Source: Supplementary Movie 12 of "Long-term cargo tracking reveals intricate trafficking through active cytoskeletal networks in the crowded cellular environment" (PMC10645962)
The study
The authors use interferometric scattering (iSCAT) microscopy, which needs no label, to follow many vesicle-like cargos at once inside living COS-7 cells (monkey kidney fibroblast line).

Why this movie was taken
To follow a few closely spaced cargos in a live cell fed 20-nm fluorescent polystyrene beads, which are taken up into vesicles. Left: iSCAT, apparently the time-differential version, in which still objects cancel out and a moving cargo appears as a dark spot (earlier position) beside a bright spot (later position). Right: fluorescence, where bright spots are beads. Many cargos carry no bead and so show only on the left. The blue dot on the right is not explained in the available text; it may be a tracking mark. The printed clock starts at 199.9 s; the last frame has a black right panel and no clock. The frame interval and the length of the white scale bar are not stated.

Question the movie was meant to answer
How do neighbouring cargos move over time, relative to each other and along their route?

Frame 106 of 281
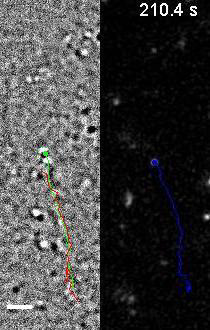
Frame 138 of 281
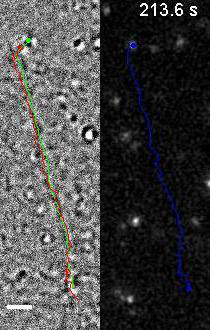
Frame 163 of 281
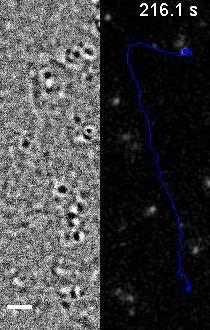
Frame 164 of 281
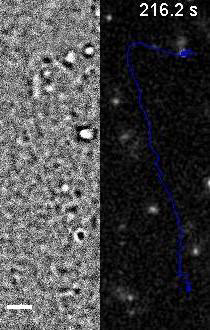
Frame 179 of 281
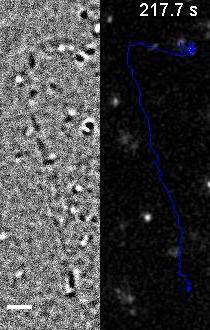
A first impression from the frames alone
Both cargos take a very tight turn, partly doubling back, without pausing. The drawn tracks show a change of heading of roughly 120-130 degrees within about half a scale bar. Leader, follower and bead carrier all make it at nearly the same place, without a clear pause. Cargos reaching a filament crossing are known often to pause, switch or pass, so two in succession making the same fast choice is notable. A sharply bent microtubule would force the choice; a crossing would require both cargos to switch alike, as a link would favour. Thin segments seen later inside or around the corner (frames 163-179) hint that a continuous curved structure exists there, but they do not settle it.

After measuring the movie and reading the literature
Two cargos round one tight corner, slowing briefly
In one event, two vesicles travelling nose to tail in a live cell swing through about 130 degrees at the same spot, slowing but with no long stop; the source paper already reports this turn and puts it at a filament crossing.

What forces this turn cannot be decided: there is no tubulin image of the cell, and no other cargo was tracked through the corner. What follows is one event, with one pair of cargos.

Two vesicles, one about 0.46 um behind the other, run up a nearly straight route and swing sharply to the right. I recovered the drawn tracks and compared them with the separately recorded fluorescent bead. All three turn through 125-132 degrees, and the iSCAT spots themselves round the corner. The turn is real, and both cargos take it at the same place with their spacing kept.

The first reader's description needs correcting. The whole turn spreads over an arc of 1.5-1.8 um, with a mean radius of 0.6-0.8 um after smoothing. The iSCAT tracks show two bends; the bead does not split the turn the same way. All three slow, from about 1.6 to 1.1-1.2 um/s, then regain speed. Simulation explains part of the slowing by geometry. Leader and follower are slower than a constant-speed two-bend path, and would fit a hold near 0.2 s; the bead barely is, and a single sharp kink without any pause fits nearly as well. So a stop of 0.5 s or more is excluded within the model, while a brief hold is neither shown nor excluded. The bead is probably in the follower, but a 3-frame lag fits the leader too, so the tracks are likely two objects.

Bend or crossing? After the turn, residual motion is strong on the approach and near background just beyond the corner, while the outgoing arm is somewhat above it. Yet the extension rises again to 14.7 at 1.2 um, overlapping the weakest outgoing value, and both arms near the corner were mostly quiet before the turn. Thin segments stop near the corner's level, but none is continuous round it. I put a bent path at about 50% and a crossing at 45%.

The source paper already reports the event: the dimer 'turned around at the intersection of the cytoskeleton', pictured in Supplementary Fig. 17, with times that appear about 2 s later than the movie clock. Passing, pausing and switching at crossings are known for single endolysosomes with the filaments imaged, and switching has been modelled for actin. None of four other movies, sampled by eye, shows a like corner; Supplementary Fig. 19 shows a slower turn-around.

What is left as new is a measurement of one reported turn. Labelled tubulin in the same view at 50 Hz would settle the cause.

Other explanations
(a) Both cargos switched tracks at a crossing, as the authors say. About 45%. For: two straight arms at a large angle; slowing at the corner in 3 of 3 tracks, beyond two-bend geometry in 2 of 3; pausing, passing and switching at crossings are documented for endolysosomes. A physical link would make two like switches expected, so a shared choice does not exclude this. Against: little activity on the straight extension (weak); no long pause, although reported pauses average 6 s with a wide spread and direct passing also occurs.
(b) Tracking or display artefact for the turn. Under 5%: seen in the fluorescence channel and in raw spots. For the exact shape and speed it is a live concern: time-differential images are medians of 0.4 s compared 0.2 s apart in the 50 Hz Methods, which rounds corners and blurs brief holds.
(c) Reversal on one straight filament. Under 3%: the outgoing arm is well apart from the incoming one.

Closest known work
Nearest: PMC10645962 (source, opened in passages): the same event, called a turn at an intersection. Left as new: only the angle, radius and speed of this one turn.
PMC5482975 (opened): endolysosomes pass, pause, switch or reverse at microtubule crossings, citing Balint 2013; direct passes without pause and a switch with z-change, with super-resolved microtubules. Differs: single vesicles, filament layout known.
PMC3573032 (opened): simulated cargo switching at actin crossings depends on motor number and filament separation. Differs: theory, one cargo.
PMC5461480 (search abstract only): myosin Va liposomes go straight 62% of the time at actin crossings in vitro.
PMC7873188 (search abstract only): synaptic vesicle precursors pause at microtubule ends.
No paper found on two adjacent cargos taking one tight bend, in a search limited to titles and abstracts.

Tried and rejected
A first marker finder jumped to wrong pixels and was replaced by local tracking. A polarity profile meant to show a height change was spoiled by overlay pixels and is not used. Raw net speed exaggerates slowing on a curve, so path speed and a simulation were used; the simulation cannot separate a brief hold from a sharper kink. Thin segments as proof of one continuous curve: rejected. 'Nearly full speed' through the corner, in my first draft: dropped, because all three tracks slow. Movies 4, 11, 13 and 14 were sampled by eye only.

